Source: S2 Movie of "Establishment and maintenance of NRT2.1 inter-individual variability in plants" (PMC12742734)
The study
The authors compare genetically identical Arabidopsis thaliana seedlings grown in the same environment, asking how expression of the nitrate transporter gene NRT2.1 compares between individual plants over time. They follow promoter activity in live seedlings with luciferase reporters.

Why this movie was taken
It is the control for time courses of the NRT2.1 promoter reporter. Seedlings (Col-0 background) carry p35S:LUC, luciferase driven by the constitutive viral 35S promoter. One square Petri dish, hand-labelled "35S", holds two rows of seeds on agar medium with luciferin; the nitrate concentration of this plate is not stated. Grey is the bright-field image; the purple-to-orange-to-white overlay appears to be luciferase luminescence, lighter meaning stronger (no colour scale in the frames). Plates stayed in an automated growth chamber (16 h light/8 h dark, about 25 °C), with short dark phases for imaging. One image every 4 h for 10 days after stratification (61 frames). No clock or scale bar is printed. The paper's measurements are of signal along the primary root.

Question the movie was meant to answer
How does the 35S reporter signal in each seedling behave over time, and how do seedlings on the plate compare?

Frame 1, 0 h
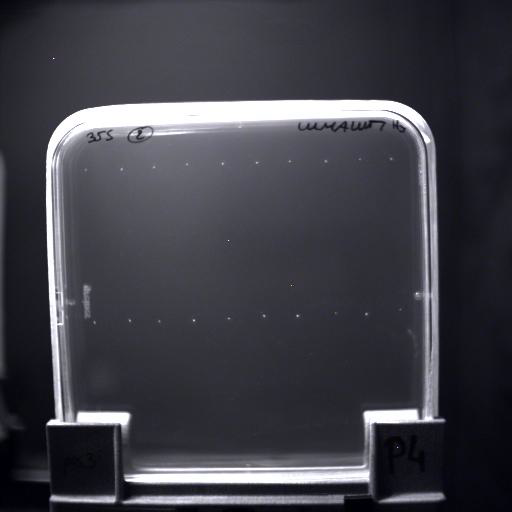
Twenty Arabidopsis seeds of one genotype, ten per row, sit on luciferin agar, each set to become a separate readout of the same transgene. In every plant the viral 35S promoter drives luciferase, which oxidises luciferin using ATP and oxygen and emits light. Because luciferase loses activity as it turns over luciferin, luminescence in plants generally follows recent synthesis rather than a lifelong store. It also depends on luciferin uptake, energy supply and the amount of living tissue. 35S is active in most tissues and is not a nitrate-responsive promoter like NRT2.1's, so this line shows how much change over time, and how much difference between siblings, arises from growth, physiology and the assay itself.

At present the seeds are at the start of germination. Stratification has ended and they should be imbibed, with the embryo restarting respiration and translation inside its coat, though none of that is visible here. Each remains a compact dot with no emerged root or cotyledons, and no clear luminescence overlay marks the rows. Reporter output is therefore below detection, probably because the embryos are small, barely active and still enclosed. The few sharp specks away from the rows, one even outside the dish, are probably detector noise, not plant signal.

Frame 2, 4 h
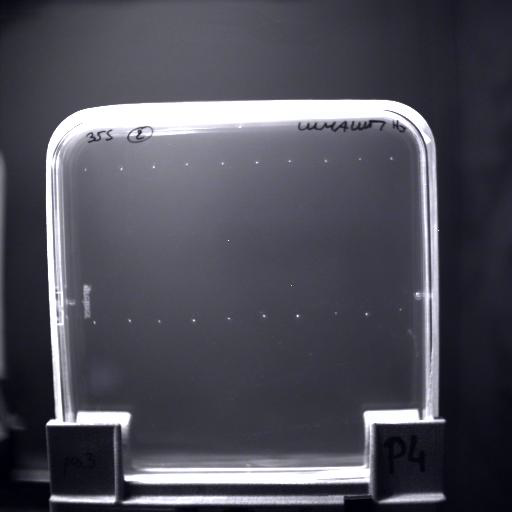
The seeds have not visibly progressed in these four hours: all twenty remain compact dots with no root or cotyledon emerging, and no luminescence overlay distinguishes them. The dots look marginally brighter, but the agar around them brightens too, so this is illumination rather than reporter output. That is expected so soon after stratification. In Arabidopsis generally, the radicle breaks the seed coat about one to two days after transfer to warmth and light, once the embryo's growth potential exceeds the resistance of the endosperm and coat.

Beneath the coat, embryos are probably raising respiration and translating stored and new mRNAs, which could include luciferase transcripts. The lack of signal cannot show whether 35S is inactive, because little luciferase, poor luciferin entry or limited oxygen would look the same. No sibling differences can be read yet. Two off-row specks stay fixed, suggesting hot pixels, while others come and go, so none reports plant activity.

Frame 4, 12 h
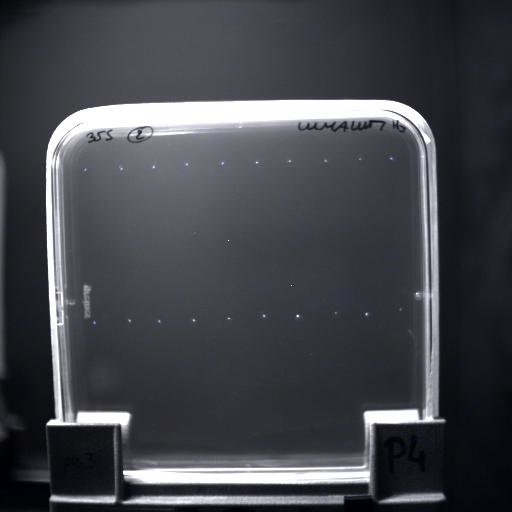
The embryos have probably begun to make detectable luciferase output while still inside their seed coats. By 12 h a faint glow, at the low end of the overlay, rises above the surrounding agar on perhaps eight of the twenty seeds, clearest on the first lower and the fifth and tenth upper. At 8 h there was at most a hint of it on one or two. The agar and the fixed speck between the rows do not gain it, so this is unlikely to be a change in lighting. All seeds remain compact with no radicle, so the signal precedes visible germination.

Imbibed embryos, and the living endosperm layer around them, are probably restoring ATP supply and translating new 35S:LUC transcripts. Slow entry of luciferin through the coat, or improving oxygen supply acting on luciferase stored in the seed, could give the same rise. The other seeds are still indistinguishable from background, but the glow is so near threshold, and overlies such bright seed coats, that this may reflect small differences in timing or detection rather than promoter activity.

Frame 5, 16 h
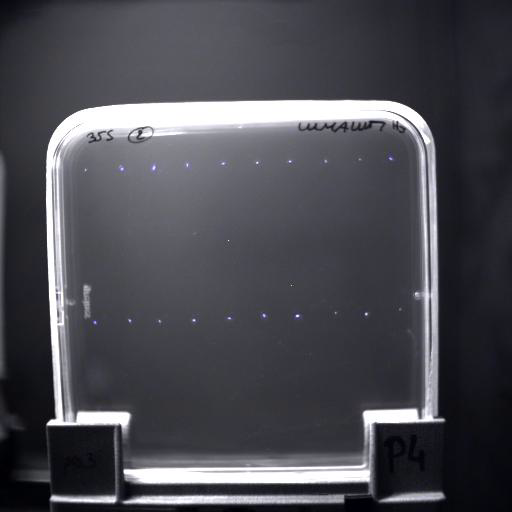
Most embryos are now raising luciferase output, and they are doing so out of step. The low-end glow has strengthened since 12 h on about twelve seeds across both rows, most clearly on the second, third and last seeds of the upper row and the first, sixth and seventh of the lower. The fixed specks on the agar do not gain it. This strengthens the view that the 12 h glow was real reporter output.

A minority lag: the first and ninth upper and the eighth and tenth lower seeds show no overlay, while the sixth and eighth upper and the third and ninth lower are barely above background. Since 35S should be on in all of them, the spread probably reflects how far each seed has got in waking up, or how easily luciferin and oxygen pass its coat, rather than different promoter settings. An early split in the coat could suddenly improve that access, but no radicle is resolved. Whether the laggards catch up will help separate delay from lastingly low output.

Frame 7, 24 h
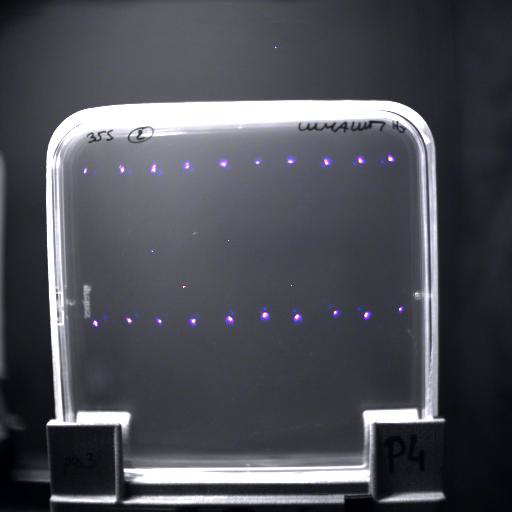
All twenty embryos now emit detectable luciferase light; every seed had already risen above the agar by 20 h, and most have climbed well beyond the threshold glow of 16 h. The laggards answer the earlier question: the eighth and ninth upper seeds, nearly dark at 16 h, now rank among the stronger ones, so they were delayed rather than permanently low. The eighth lower seed has reached the middle of the range, the tenth stays modest, and the first and sixth upper seeds, also late, have risen clearly but remain the weakest. Early rank therefore predicts later output poorly.

So steep a rise probably combines renewed protein synthesis with better luciferin and oxygen entry as coats begin to split. Luciferase that had met little substrate could also give an initial burst. A few signals look slightly elongated, compatible with an emerging radicle, but no root is resolved; the surrounding halo is probably optical spread, not tissue.

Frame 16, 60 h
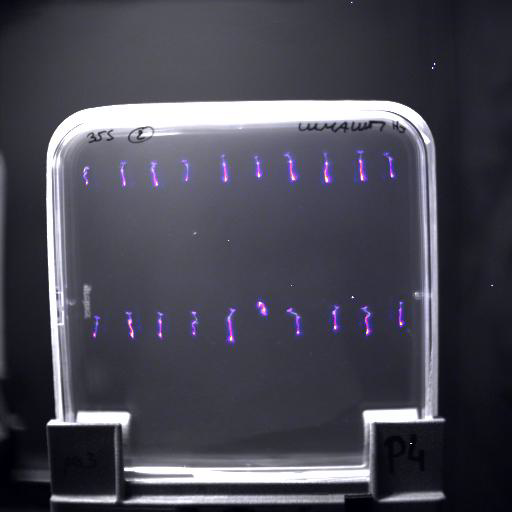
All twenty embryos have germinated, and nearly all are now seedlings with a gravitropic root growing down and a paler hypocotyl lifting cotyledons above it. Radicles are clear in most by 36 h, when output is concentrated in short, bright axes. Over the next day the axes lengthen while the signal along many of them weakens, leaving the strongest light in the lower root and often at its tip.

Cell elongation probably dilutes luciferase as vacuoles expand, whereas the tip's small, cytoplasm-rich meristem cells keep synthesising it. Fading of an initial burst or falling luciferin supply could contribute; shoots, partly off the agar, may also receive less substrate.

Siblings still differ: the eighth and ninth upper seedlings remain strong and the sixth fairly modest, so rank at 24 h partly persists. The sixth lower seedling glows but stays compact and shows no downward root, so light output and normal growth can separate. Its root may be curled, misoriented or growing out of view.

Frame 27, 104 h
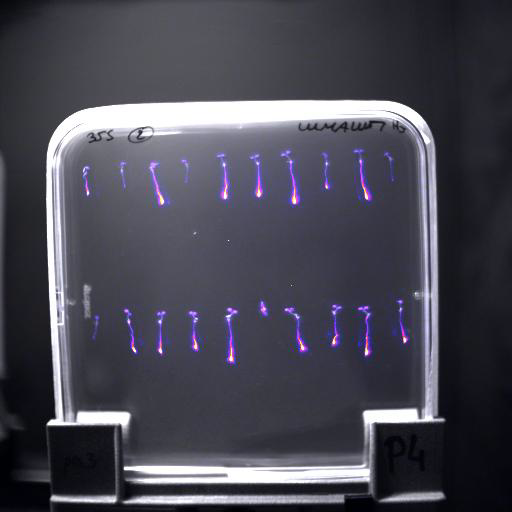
The seedlings have split into vigorous growers and stalled plants, and luciferase output follows that split. Most have opened their cotyledons. In the vigorous roots the tip, where dividing cells probably make most luciferase, has brightened again since a low at about 60 to 70 h, while elongation only now begins to quicken. As the root advances, the tissue left behind stays dimmer.

The second, fourth and tenth upper roots and the first lower root stopped lengthening at about 64 to 76 h; their tips began to dim as they stopped and most of the fading came over the following 30 to 40 h. The eighth upper seedling, among the strongest at 60 h, nearly stopped from about 64 to 88 h and was dimmest near 92 h, but is now creeping forward with a slightly brighter tip, whereas the modest sixth has a bright one, so early rank has broken down. The compact lower seedling has dimmed by about a third since 60 h, which weakens my earlier claim that light and growth can separate.

Dilution by elongation cannot explain fading in roots that no longer elongate. Falling synthesis or ATP is likelier, although poor agar contact could limit both growth and luciferin uptake. Neither stalling nor dimming requires a difference in 35S itself.

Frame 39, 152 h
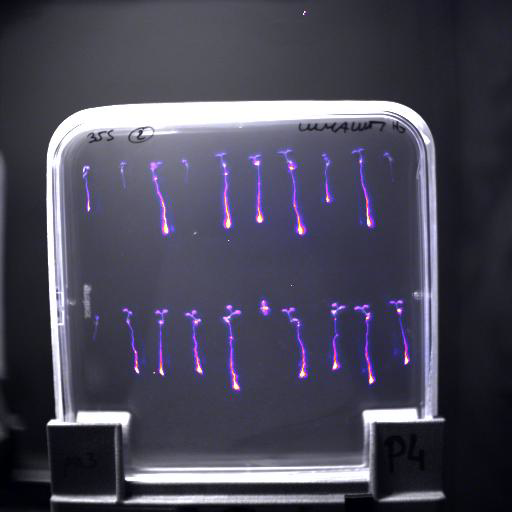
Primary roots in the vigorous seedlings are not only extending but speeding up, by roughly a quarter since about 100 h, and luciferase output stays highest at the advancing tips while older root tissue continues to glow less brightly. Active protein synthesis in the meristem, plus contact with fresh agar and luciferin, would sustain this pattern. Light-grown Arabidopsis roots in other work also accelerate over their first days before settling to a constant rate (PMC4762386).

The second, fourth and tenth upper roots and the first lower root remain arrested and fainter, consistent with declining metabolism or poor substrate uptake. The first and eighth upper roots form an intermediate class, growing at little over half the vigorous rate: the eighth has lengthened again and regained a brighter tip, so its earlier dimming was not permanent loss of 35S activity.

Luminescence has also become clearer at several hypocotyl-root junctions and shoot bases, and as small spots along the third and fifth upper and fifth and eighth lower roots. Dividing cells preparing new roots are possible, but none has emerged. The compact lower seedling has spread its shoot organs and brightened without a visible primary root, so I withdraw part of my 104 h doubt: reporter output can separate from visible root growth.

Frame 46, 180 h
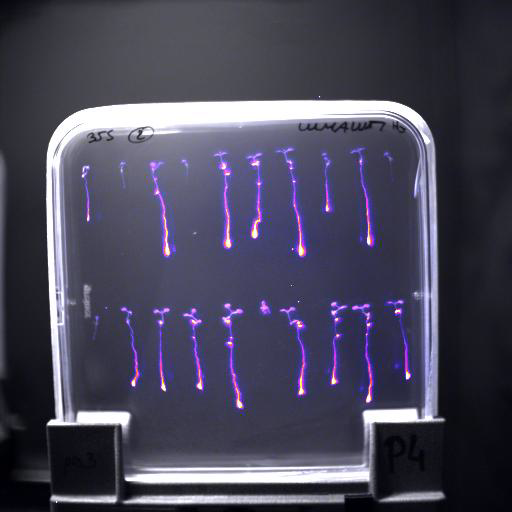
The vigorous seedlings are probably building lateral roots while their primary roots keep growing. Discrete bright spots have appeared or strengthened on mature root and near the hypocotyl junction, most clearly in the fifth, eighth and ninth lower and the third, fifth and sixth upper plants. They stay put as the tips advance, as expected of primordia, which arise from pericycle cells, and their small, protein-rich dividing cells would concentrate luciferase. This strengthens the 152 h guess. The fifth lower spot now bulges sideways, and the sixth upper plant's junction signal has widened into a short sideways stub, suggesting emergence, though no long new root is resolved. The eighth's lower spot sits on the outer side of a root bend, where laterals usually form (PMC4762386).

The sixth upper root veered sideways by 160 h, then turned downward, keeping its bright tip. Gravitropism probably corrected a deflection, perhaps by the agar.

The first and eighth upper roots have lengthened further, whereas the four arrested roots remain short and dim. The compact lower seedling keeps about the output it reached at 152 h, and a thin, dim process is just becoming visible at its side, perhaps a root held off the agar.

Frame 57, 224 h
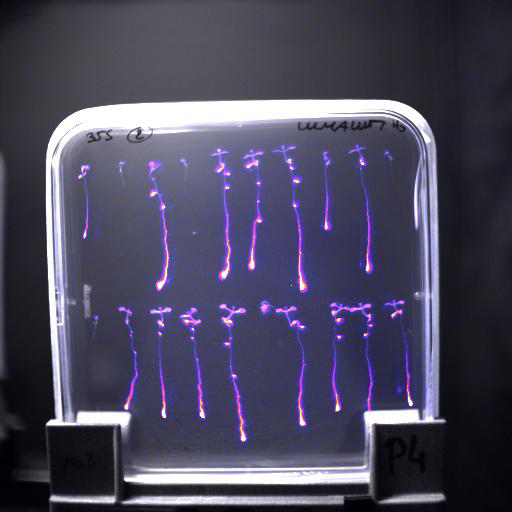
The vigorous seedlings now carry short emerged roots as well as primordia, formed in a mostly shoot-to-tip sequence while their primary roots keep growing. At the hypocotyl-root junction, the glowing stubs of the fifth and sixth upper and fourth and tenth lower plants have drawn out into axes slanting or running sideways, so these are probably junction (adventitious) or uppermost lateral roots with their own meristems. Older spots bulge to one side on the third and seventh upper and fifth and eighth lower roots. New spots arise nearer the tip: one on the fifth lower root rises from about 204 h and is strong by 220 h. The sixth upper root has gained one on the outer side of its bend, where laterals usually form; bending mainly sets position rather than number (PMC4762386). Root between spots has dimmed, probably because mature, vacuolated cells make less luciferase or receive less luciferin.

Small new organs between some cotyledons are probably first true leaves. The first and eighth upper roots advance at about six-tenths of the vigorous rate, while the four arrested plants remain dim. The compact lower plant has extended its thin, dim process further. Whole-root signal therefore mixes tip activity, primordium number and ageing tissue even with a constitutive promoter. The ninth lower tip has grown behind the holder, so its missing bright tip is not a loss of expression.

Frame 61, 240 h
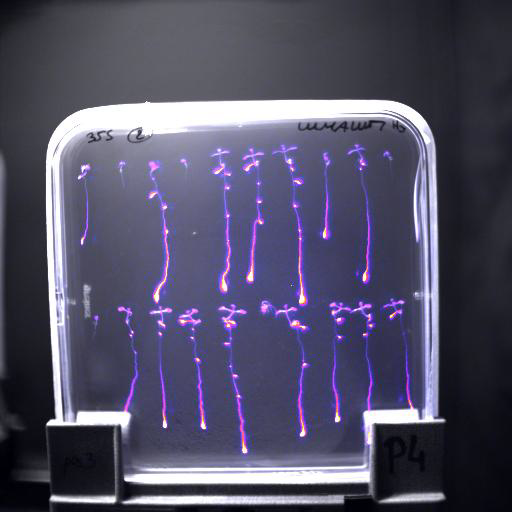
The vigorous seedlings are extending their root systems by activating new lateral sites while older ones grow out. Since 224 h, luciferase has concentrated in discrete new spots closer to the tip on the third, fifth and seventh upper and second, fourth and fifth lower roots, probably primordia. At the seventh lower root's bend, a faint spot brightens from about 232 h and bulges to the outer side by 240 h. The junction roots of the fifth and sixth upper and tenth lower plants are now the longest new axes, and the older outgrowths on the third and seventh upper roots are short axes too, strengthening the case for emerged roots with their own meristems.

Primary tips still advance with the strongest output. The second and tenth lower tips pass behind the holder, while the ninth's glow shows at its edge, supporting concealment rather than loss. The first and eighth upper roots continue more slowly, and the four arrested plants stay dim.

Over ten days, then, constitutive 35S output is neither constant nor equal between siblings. It follows growth and meristem number, probably modified by luciferin and ATP supply, so NRT2.1 differences need comparison with this baseline.

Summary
In every seedling, 35S drives luciferase, but light output also depends on synthesis, ATP, oxygen and luciferin. Seeds are silent at 0 h, a few glow at 12 h and all emit by 20 h. Radicles are clear in most by 36 h. By 60 h most light sits in growing roots, often at the tip, where small, protein-rich dividing cells probably make the most luciferase. The kymograph follows the seventh lower root. Its tip is dimmest near 60 h, brightens from about 64 to 108 h and then holds, while growth quickens from about 96 h and nearly doubles by the end; the other vigorous roots behave alike. Tissue behind the tip stays dimmer and partly fades. A spot near that root's top is clear from about 148 h and stays in place, as expected of a primordium. By 180 h similar spots mark many roots, and by 204 to 240 h short new roots extend, longest at several hypocotyl-root junctions. By 104 h the plants have split: four roots stopped at about 64 to 76 h and faded, two upper roots grow slowly, one lower seedling shows no primary root, and thirteen grow vigorously.

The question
This movie answers the question partly. Each vigorous seedling's signal switches on during germination, weakens along much of the young axis, then recovers and stays strongest at the advancing tip, with lateral sites added later (24, 60, 104, 180 and 240 h; kymograph). Siblings differ in onset (16 h), and later divide by growth class (180 and 240 h). Early rank predicts poorly: the eighth upper seedling was strong at 60 h, dim by 80 h and bright again by the end. Every root that keeps growing in view keeps a bright tip. In the companion NRT2.1 plate (S1 movie), by contrast, several long roots grow on with little or no light at 240 h, most of the plate's light is lost between about 48 and 84 h, and a stronger daily swing appears. Those differences therefore probably exceed what growth and the assay produce here, although display scales may differ. Without a colour scale, and with bright tips partly saturated, I cannot give true amplitude or variability, or separate transcription from substrate, energy and tissue amount.

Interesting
1. Vigorous tips dim to about 60 to 70 h, then brighten about a day before growth accelerates. This could mark a shift from seed reserves to photosynthetic sugar, which in other work sustains the root meristem (PMC10480265). Better luciferin contact could also do it. Confidence is low to moderate. Test by adding sucrose or altering light, with meristem size and ATP measured.

2. Four roots stop within that same low and never recover, whereas the eighth upper root pauses, dims, then regrows and brightens. Seedlings may pass or fail the energy transition there; poor water or agar contact is an alternative. The companion plate also holds many stunted seedlings, so arrest is not peculiar to this line. The pattern is clear, the cause is not. Test by moving arrested seedlings to fresh or sugar-containing agar, staining for viability, and resupplying luciferin.

3. Fixed spots precede sideways bulges, some on the outer side of root bends, so 35S:LUC may report primordia before emergence. Persistent spots of an auxin reporter, DR5:LUC, did match stained primordia in other work (PMC4762386). I am fairly confident of this for spots that bulge or elongate, less so for the rest, since local luciferin uptake could contribute. Test by imaging with DR5 or a primordium marker, bending roots deliberately, and using *slr-1*, which lacks lateral roots.

